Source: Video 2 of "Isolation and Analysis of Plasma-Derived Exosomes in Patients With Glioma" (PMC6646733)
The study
The authors develop a density gradient ultracentrifugation (DGU) method to isolate exosomes (small extracellular vesicles) from human blood plasma, and compare glioma patients with normal donors in particle size, concentration and cargo.

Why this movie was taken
It is a nanoparticle tracking recording (NanoSight NS300) of a glioblastoma (GBM) patient's plasma sample after the second of two spins. Spin 1 is 90 min on an OptiPrep gradient; its top 10 ml is collected and most of it is spun again for 16 h (Spin 2), then concentrated to about 200 µl. For imaging, 10 µl was diluted in 990 µl PBS. A companion movie shows a GBM sample after Spin 1. It is a single greyscale panel: particles suspended in liquid appear as bright spots by scattered light, with no cells and no fluorescent marker described. The instrument follows their motion to estimate size and counts them for concentration. Frame interval and scale are not given.

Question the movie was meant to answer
What are the size and concentration of the particles in the sample after two-step DGU?

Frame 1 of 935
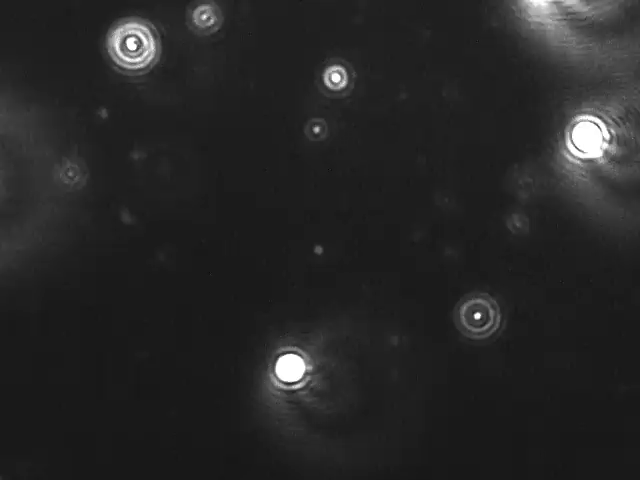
Plasma from a glioblastoma patient carries exosomes, membrane vesicles that cells release when multivesicular endosomes fuse with the plasma membrane, taking protein and RNA from their parent cells into the blood. Platelets, blood cells and endothelium supply many of the vesicles in plasma, and tumour cells probably add only a fraction. Lipoproteins, larger microvesicles and protein aggregates share this fluid, and the two density spins are meant to reduce them. No cell is acting here: once diluted in PBS, each particle should be driven only by collisions with water molecules, plus any bulk flow. Smaller particles diffuse faster, so tracking their paths gives hydrodynamic diameter, and counting them gives concentration.

At this moment the suspension is sparse but strongly mixed. Two particles scatter enough light to saturate the camera, several show a bright centre with diffraction rings, and about a dozen are barely above background. Because scattering rises very steeply with size, the brightest are probably large vesicles, aggregates or debris, while the faint ones are better candidates for exosome-sized particles; focal depth also alters brightness and produces rings, so ring width is not particle size. Scattering alone cannot separate an exosome from a lipoprotein, and a single frame shows no motion yet.

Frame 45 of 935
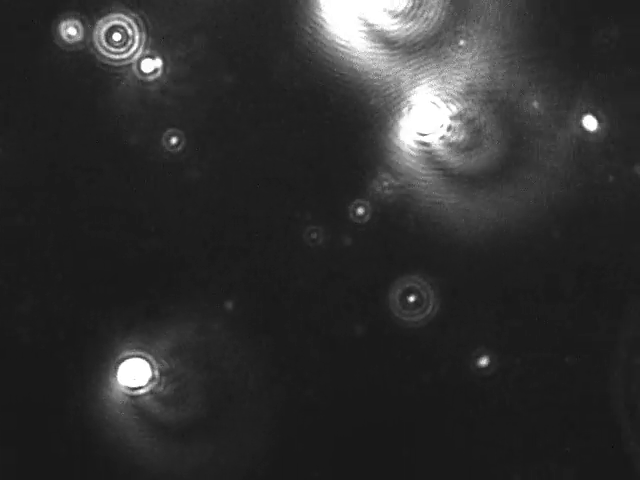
The liquid is carrying the particles, so most of the travel here is bulk flow rather than diffusion. Nearly all of them shift in the same direction, including the two saturated scatterers. The lower one crosses a quarter of the field while its step-to-step sideways wander, about half a percent of the field width, is close to that of the ringed particles, so it does diffuse, but far too little to explain the travel. They do not move as one sheet: most cross about a quarter of the field, one ringed particle covers less than half that, and another barely moves. Sheared flow, slower near the chamber walls, would explain this, since rings suggest those two lie outside the focal plane; adhesion to the glass could also hold the slowest.

Brownian motion appears as the smaller, uneven wander left over once this drift is removed, and size should be calculated from that part. One small particle overlaps the nearly stationary ringed one and then separates, so they did not aggregate and probably passed at different depths. One saturated particle's core spreads into fringed glare, more likely through defocus or overlapping scatter than vesicle rupture. New particles also enter with the flow, so counting samples fresh liquid.

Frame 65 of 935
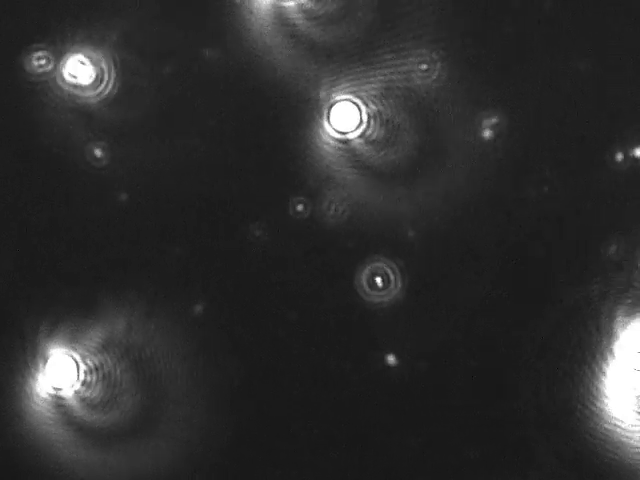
The flow still carries the particles the same way, but they do not pause together. Midway through the interval the central ringed particle almost stops for several frames, while a small bright particle near the upper ringed one runs on through the same lull at full pace. A faint particle near the centre drifts briefly backward earlier on while its neighbours advance, and a faint pair comes close, then separates again. A pulse in the whole flow would slow them at the same moment, so this independent stepping is probably diffusion, the part that carries size information, though shear may add to it. Both strongly ringed particles advance too, more slowly than most, so slow flow at another depth now fits better than adhesion to the glass.

A small bright particle reaches the upper ringed one and their images fuse. They may only overlap in depth; aggregation would require them to keep travelling together.

Another saturating scatterer arrives with fresh liquid, so the twice-spun sample still contains strongly scattering particles, perhaps large vesicles, aggregates or debris. Though few, their glare can hide exosome-sized particles and lower the count locally.

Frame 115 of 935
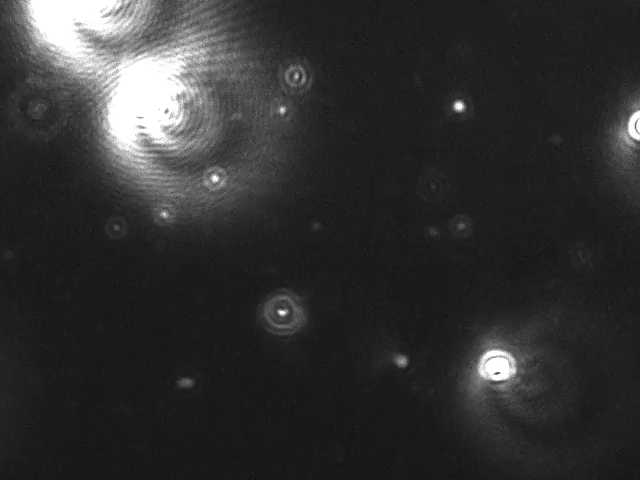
The flow goes on carrying the particles the same way, with the small upper particle and ringed one separating again, so they had only overlapped in depth. The larger central ringed particle still advances at about half the pace of most others, supporting sheared flow. A small particle below it jogs sideways to the drift while its ringed neighbour hardly does, as expected for Brownian motion, though depth-dependent flow may contribute.

Particles also appear to move through depth: a diffuse ring beside the central saturated scatterer sharpens into a bright point, while the slow upper ringed particle fades. Two saturated arrivals, followed by position and drift, shrink to modest spots as the central scatterer's glare spreads. Opposite trends argue against a common camera change; passage through uneven laser light and focus is likelier than vesicle rupture, although a tumbling aggregate could contribute. My earlier reading of brightness as size was therefore too strong: size is safer from diffusion, and the glare may still bias counts of faint vesicles.

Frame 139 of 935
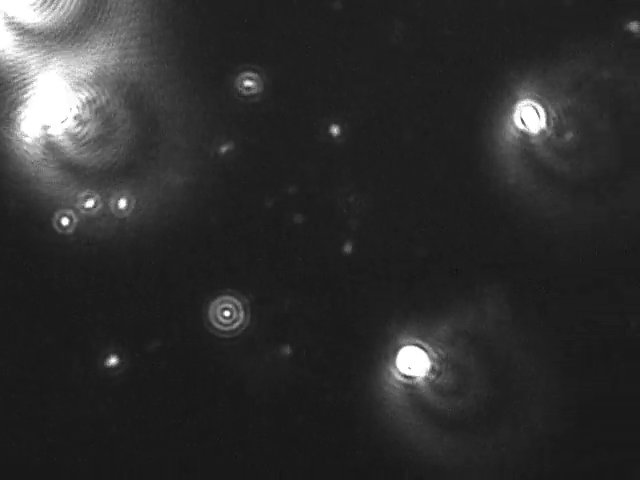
The flow keeps carrying the particles across the field, and diffusion now stands out against it. The steps are not synchronized: the central ringed particle almost stalls midway and the upper ringed one briefly steps back, while a small bright particle beyond them advances steadily. A pulse in the flow would slow them together, so independent Brownian steps are likelier. The central ringed particle also wanders sideways and returns almost to its line, correcting my suggestion that it hardly jogs; its slower net travel still fits shear.

Below the departing saturated pair, three particles bunch as the trailing two catch up, yet they remain separate, so no aggregation is visible. The rearmost briefly looks double, then single again; a fast step blended within one recorded image is likelier than splitting, though a tumbling doublet is possible. The two leading ones brighten and sharpen, probably by moving into better focus or illumination. As the pair's glare withdraws, faint vesicles should become easier to count there.

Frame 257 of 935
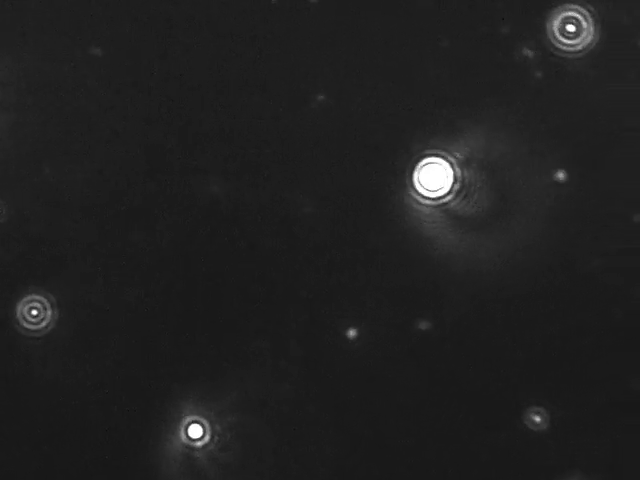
The flow replaces nearly the whole population in view, and only the central ringed particle stays throughout. It creeps at first, then roughly doubles its pace, while several small particles keep a faster, steadier drift. One overtakes it at close range and moves on without sticking. A change in the whole flow would not affect one particle this way; it probably drifted into a faster layer, with Brownian steps adding scatter. If such shear is not removed, it can pass for diffusion and make particles seem too small.

As the saturated pair leaves, its fading glare uncovers a slow ringed particle, so it was hiding material. Yet the cleared area shows only a few faint particles and ends almost empty, consistent with a sparse suspension, though vesicles below detection could remain.

The other two saturated scatterers seem to dim to faint spots in mid-field, probably by leaving the focus or beam, while new ones arrive. Large vesicles, aggregates or debris therefore recur in this twice-spun sample.

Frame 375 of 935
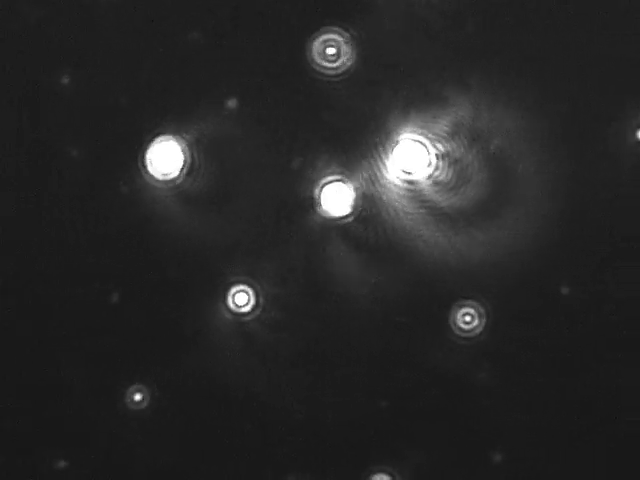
The flow brings in a more particle-rich stretch of liquid, which includes two more saturated scatterers. Just after the nearly empty view, this shows how much a count depends on the moment sampled.

The older saturated particle travels at about two thirds of the pace of the two newcomers, while a small bright one outruns them all, as sheared flow would produce.

Across the flow, the upper ringed particle repeatedly jumps back and forth. Its saturated neighbours do so too, with sideways steps only slightly smaller, about 70 to 90 percent as large. Neither shear along the stream nor a pulse explains sideways steps that differ from one particle to the next, so this is probably diffusion. The difference is too small, over so few steps, to say that the ringed particle is smaller. It also means the saturated ones need not be much larger than their neighbours, however brightly they scatter.

Below the newcomers, a bright particle looks elongated, then round, then elongated at another angle. Two ringed ones also briefly double, so fast steps blended within one image are likelier than splitting, though a tumbling doublet is possible. The two newcomers' glare overlaps, but they stay separate, giving no sign of aggregation.

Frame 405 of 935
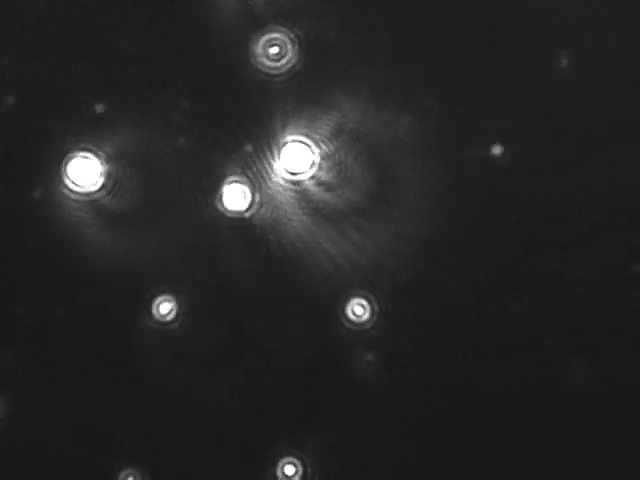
The flow carries the same group onward, and the leading saturated scatterer now behaves like an irregular object turning over. It throws out a one-sided fan of glare, shrinks to a lopsided spot with a fringed tail, swells again, then looks notched before becoming compact. Its equally bright neighbour mostly stays round, so a camera or beam change shared by both is unlikely. I had favoured defocus or overlap for such glare; here a tumbling aggregate is probably the better explanation, and rupture fits poorly because the particle keeps recovering its brightness. The two draw closer at first, then travel at matched pace with a shifting sideways gap, so they do not appear bound together.

The upper ringed particle stalls for about half the interval while its neighbours advance, probably because diffusive steps opposed the drift. A fast small particle following the group repeatedly dims and brightens along one continuous track. If it fell below the detection threshold, tracking could break its path or count it twice.

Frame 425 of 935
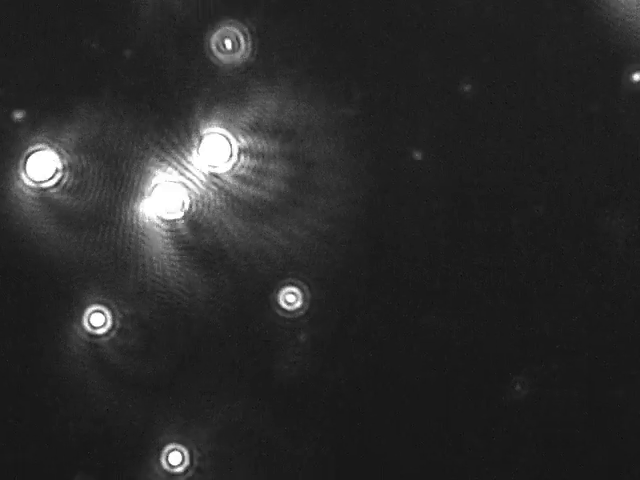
The flow and diffusion remain partly mixed here. Five of eight tracked particles, including both saturated newcomers' trailing member and the older saturated one, move faster late in the interval, but one of the lower ringed particles and a small bright particle slow down and the leading newcomer keeps its pace. A pulse in the flow can therefore explain only part of this; independent steps explain the rest. The older saturated scatterer almost stops before it moves on, and overall it covers about half the distance of the trailing saturated newcomer, consistent with slower liquid at its depth. Of the two ringed particles below, one swings sideways and partly returns while the other drifts mostly the opposite way, so diffusion explains this better than shared flow. The lowest one travels farthest and changes its direction of elongation before looking round again; fast steps blended within one image probably explain this.

The leading newcomer again throws lopsided glare, regains a nearly round outline, then becomes lopsided, supporting a tumbling aggregate. The trailing one gains on it while their sideways gap widens, so their pace is not as matched as I said. The fringed bridge between them is probably interference of scattered laser light, not contact. A diffuse glow entering at the upstream edge probably marks another large scatterer.

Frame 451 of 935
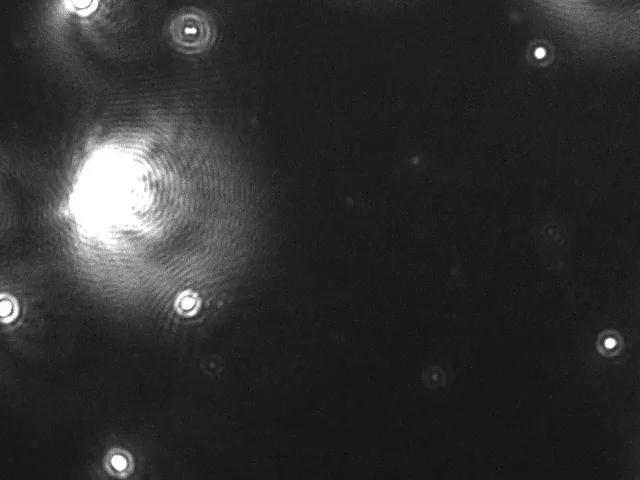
The flow carries the two saturated newcomers into one line of sight, where their glare merges. The trailing one keeps gaining and now cuts across the stream toward the leader, so the widening sideways gap I described reverses. Two lobes remain at mid-interval, but only one nearly round mass, with a small projection, at the end. I cannot say whether they touch. Salt in PBS screens charge, and molecular attraction probably acts over far less than their starting gap, so shear and chance wander likely brought them together. Aggregation would require them to stay joined as they move on.

Elsewhere, timing again separates individual motion from shared flow. The upper ringed particle barely advances at first and then speeds up, while the lowest one nearly stops at the end and the middle ringed one moves steadily. A common pulse cannot explain this; diffusion on top of shear can. Another saturated scatterer enters from the side, and the merged glare may be hiding faint vesicles, so counts here are probably low.

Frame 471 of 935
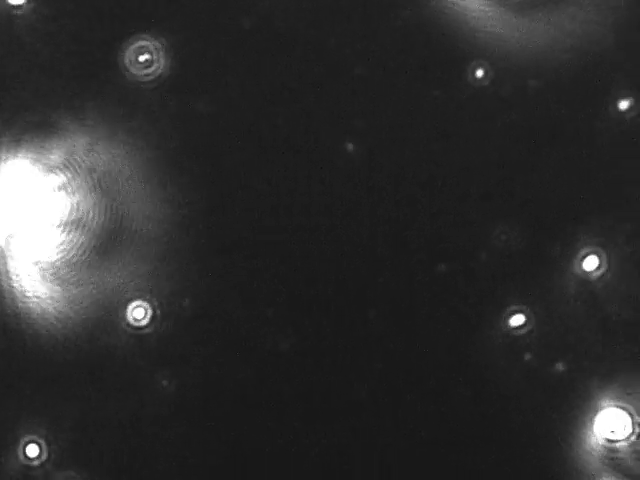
The flow carries the merged saturated pair partly out of view, so whether it has aggregated stays unresolved. Its glare shifts repeatedly between a compact mass and a lobed one, with a changing downward tail, and the two scatterers never clearly separate. A tumbling doublet would do this, but so would two particles overlapping at different depths, since the leader already threw lopsided glare when alone. The glare travels about 1.7 times as far as the ringed particle beneath it, so it probably lies in faster liquid.

Diffusion shows well in the two slower ringed particles. The upper one stalls while the one beneath the glare advances; then the upper one moves on as the other steps slightly backward. A shared pulse cannot produce that exchange. Sideways drift also differs, with the upper one and a small upstream particle moving in opposite directions.

Fresh liquid delivers several bright particles, faint ones and another saturated scatterer behind a nearly empty stretch, so counts will again depend on when they are taken.

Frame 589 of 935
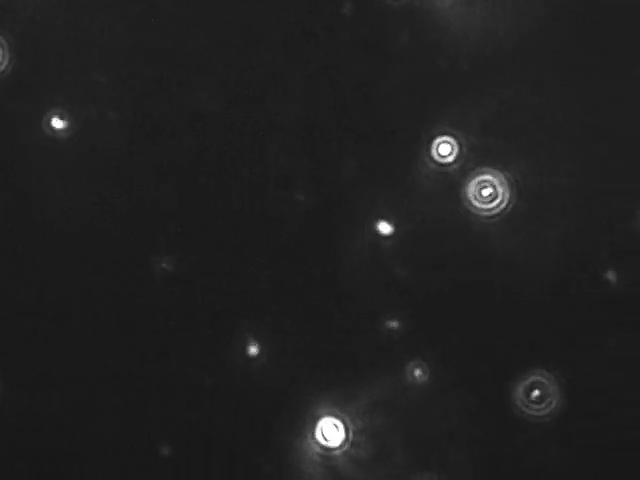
The flow sorts the particles by depth. Those with the widest rings, farthest from focus, move slowest: the upper and lower ringed ones creep, moderately ringed ones go about twice as far, and several compact bright ones farther still. Sheared flow predicts this link between defocus and speed; diffusion alone would not.

A saturated newcomer overtakes a wide-ringed particle inside its own glare, and both continue separately. Two bright particles that entered almost touching also part, the upper one running ahead. Close images therefore seldom mean binding here. The merged saturated pair has now left without separating, so whether it aggregated cannot be settled.

Saturated scatterers again fade while moving downstream: the lower one falls to a faint spot along a steady track, and the overtaker shrinks to a compact spot. Several smaller particles dim around mid-field too, so passage out of the brightest light or focus is more likely than rupture. Size should therefore come from drift-corrected motion, and the same particle could be counted or missed depending on where it is.

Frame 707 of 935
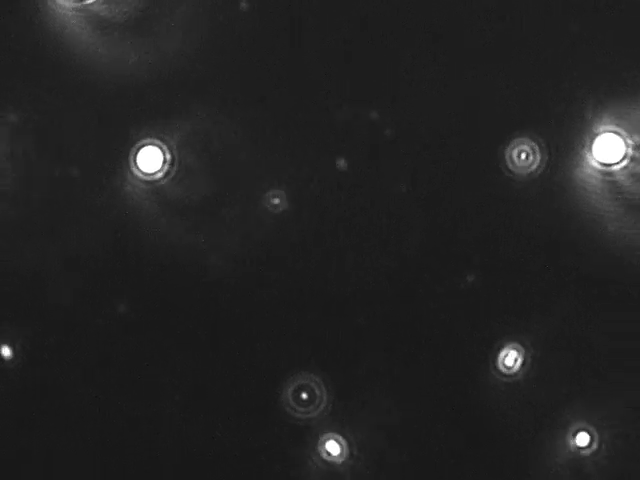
The overtaking saturated scatterer runs well ahead of the wide-ringed particle it passed, so the two never bound. It does not leave the view: it regains rings for a while, shrinks to a compact spot, then fades below detection within a few frames while still well inside the field, probably by leaving the light or focus. The passed particle does the reverse, brightening from pale rings to a saturated disc as it moves downstream, while the lower saturated one keeps dimming along its track. Mid-field dimming is therefore not a general rule, as I had suggested; each particle's own depth in the beam and focus probably sets its brightness, though tumbling could add to it.

A late newcomer slows to about half its pace, while several neighbours speed up. It has probably wandered into a slower layer, though diffusive steps against the drift could contribute. It comes close beneath the faint wide-ringed particle, but their cores stay distinct.

Two compact bright particles fade from their expected paths, so tracking may lose them. Another saturated scatterer enters, and a large glare source grazes the field's edge, so strongly scattering particles still recur and may mask faint vesicles.

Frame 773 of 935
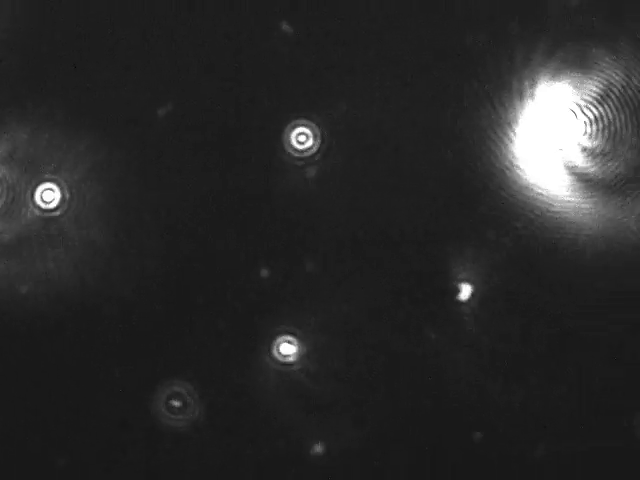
The flow delivers one of the most intense scatterers so far. Its lopsided, fringed glare swamps the upstream edge. It may be an aggregate or debris, but glare also depends on where a particle sits in the beam and focus, so it cannot by itself place the particle far above exosome size. Either way, the two spins have not removed such strong scatterers.

An earlier saturated scatterer does the reverse. It runs steadily faster than the ringed particle ahead, abruptly loses its glare and becomes compact, then almost vanishes just below that particle. The neighbour stays bright throughout, so this is not a camera change. Passage out of intense light or focus is likelier than rupture, though a turning aggregate could contribute.

A small bright particle goes from oval to two-lobed to notched as it advances. This fits a tumbling doublet, though blended Brownian steps remain possible.

A faint particle overtakes a ringed one inside the departing saturated scatterer's glare, nearly disappears, and a small spot then shows again just ahead of where it was; the ringed one dims and recovers. Interference or masking could explain this, and either would break tracks and bias counts. The lowest wide-ringed particle creeps, then more than doubles its pace as others hold or slow, probably through shear and diffusion.

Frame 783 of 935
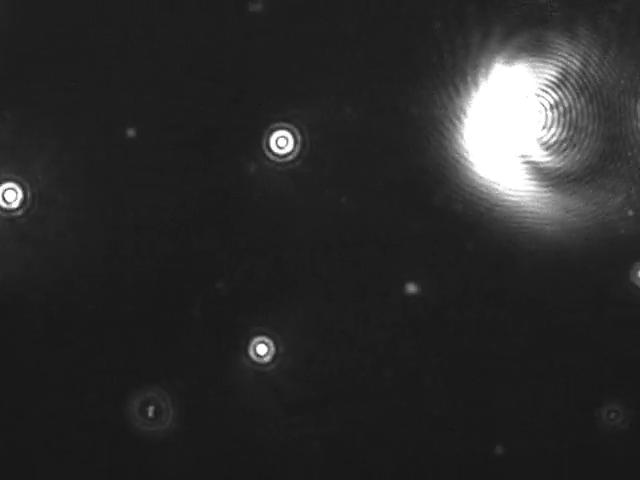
The most intense scatterer rides in fast liquid, covering about twice the distance of the three ringed particles farther along. Its lopsided glare keeps its outline and orientation, unlike the earlier scatterer that seemed to tumble. It may be too large to turn much in this time, or illumination and defocus may set the asymmetry.

The faintest particles show diffusion best. Two upstream of the departing ringed one move apart across the stream, while the ringed particles mostly hold their lines. Small particles should wander this way, making these better exosome candidates, although local flow could contribute. Others fade almost below detection, so a count would miss them.

The departing ringed particle dims, then recovers its rings as neighbouring glare leaves, supporting interference. The small bright particle goes from notched to round, streaks, then dims; a ringed neighbour looks double as it streaks, then single again, so blended steps now seem likelier than the doublet I favoured.

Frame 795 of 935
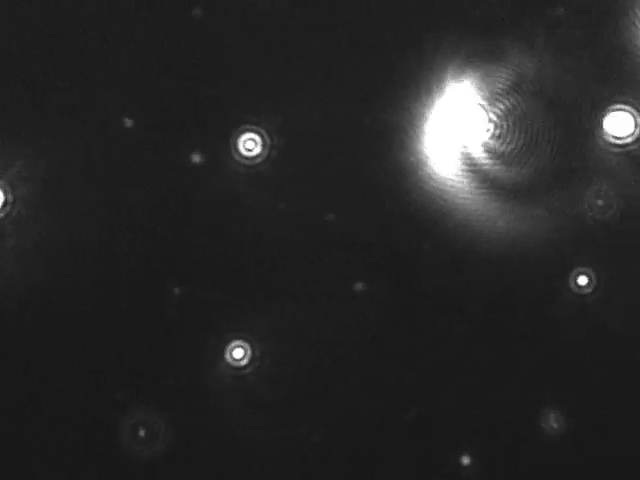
The particles take their large steps at different moments, so independent diffusion again shows on top of the flow. The upper central ringed particle jumps ahead mid-interval while the lower one slips slightly back, and the lower one then makes its own jump. Each looks doubled or streaked during its jump and round again afterwards, which strengthens the case for blended steps over doublets.

A compact faint particle farther downstream jitters almost in place while another faint one closes from behind. It is probably in slow liquid near its own depth, or diffusing against the drift, so sharp focus does not guarantee fast flow as I implied. The lowest wide-ringed particle slides sideways by about 3 percent of the field width, while the ringed particle nearest it hardly shifts across the stream. That is about twice the sideways wander expected from a few random steps, so diffusion can still explain it; a cross-flow confined to its depth is possible but nothing else here shows one.

The intense scatterer's glare shrinks while keeping its notch and orientation, fitting passage out of intense light or focus, though slow turning is possible. As the glare withdraws, a faint particle behind it shows its rings. A round saturated scatterer follows, so strongly scattering material still recurs.

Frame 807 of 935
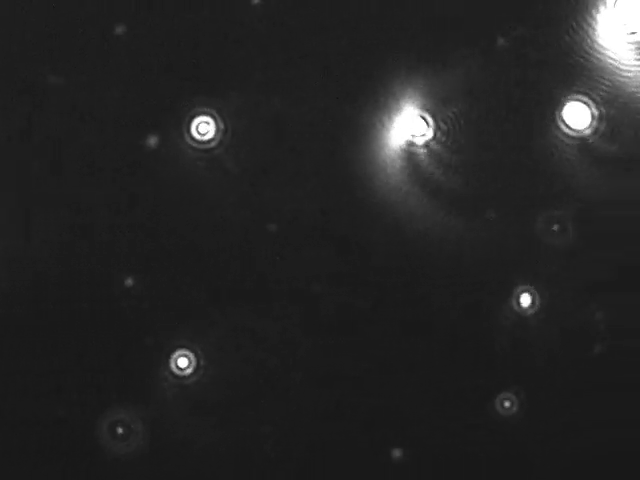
Diffusion shows most clearly here in the faintest particles. Two near the leading edge wander across the stream in opposite directions, closing the gap between them by far more than the nearby ringed particle moves sideways; local flow may contribute. One fades almost out, and another in mid-field drops to the detection limit, so tracking would probably lose both.

The bright ringed particle on the upstream side stretches diagonally, then across the stream, each time along the direction it is stepping, and looks round between. That favours blended steps over a tumbling doublet.

The intense scatterer loses much of its glare, exposing a compact ringed core with the glow off-centre ahead of it. Uneven illumination or an overlapping particle could therefore explain the lopsided glare as well as an aggregate or debris could. It still outruns the round saturated follower, though by less than twofold, and neither brightens nor dims with it, so passage out of light or focus remains likely. Another huge scatterer enters behind them.

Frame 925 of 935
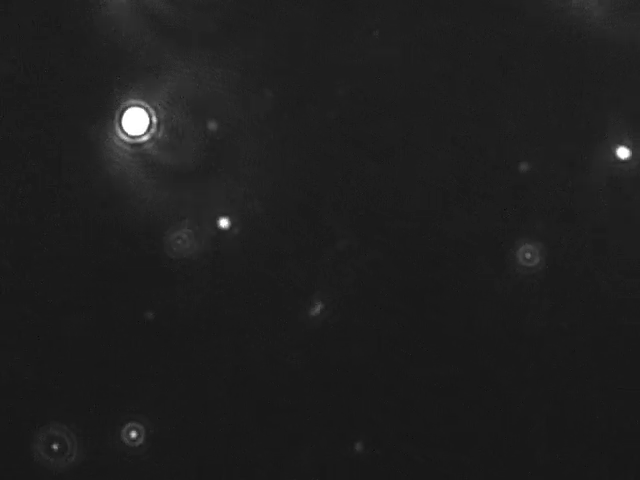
The flow renews nearly the whole population, and shear is now very clear: the lowest wide-ringed particle covers only about one-sixth of the distance of its ringed neighbour, probably because it lies near a chamber wall.

The intense scatterer loses its glare, shrinks to a compact spot and then nearly vanishes, while the round saturated follower crosses most of the field undimmed. Passage out of intense light or focus still fits best, so its great glare was no proof of great size. The follower sinks into the huge newcomer's glare and emerges round as that glare leaves sideways, so the two did not bind.

A small bright particle swings across the stream and back, far more than its neighbours, then appears to fade. Diffusion is the likeliest cause, so it is probably small despite its brightness.

The remaining view is sparse, with mostly faint particles. Exosome-sized vesicles may be present, but these images cannot identify them or provide a reliable concentration.

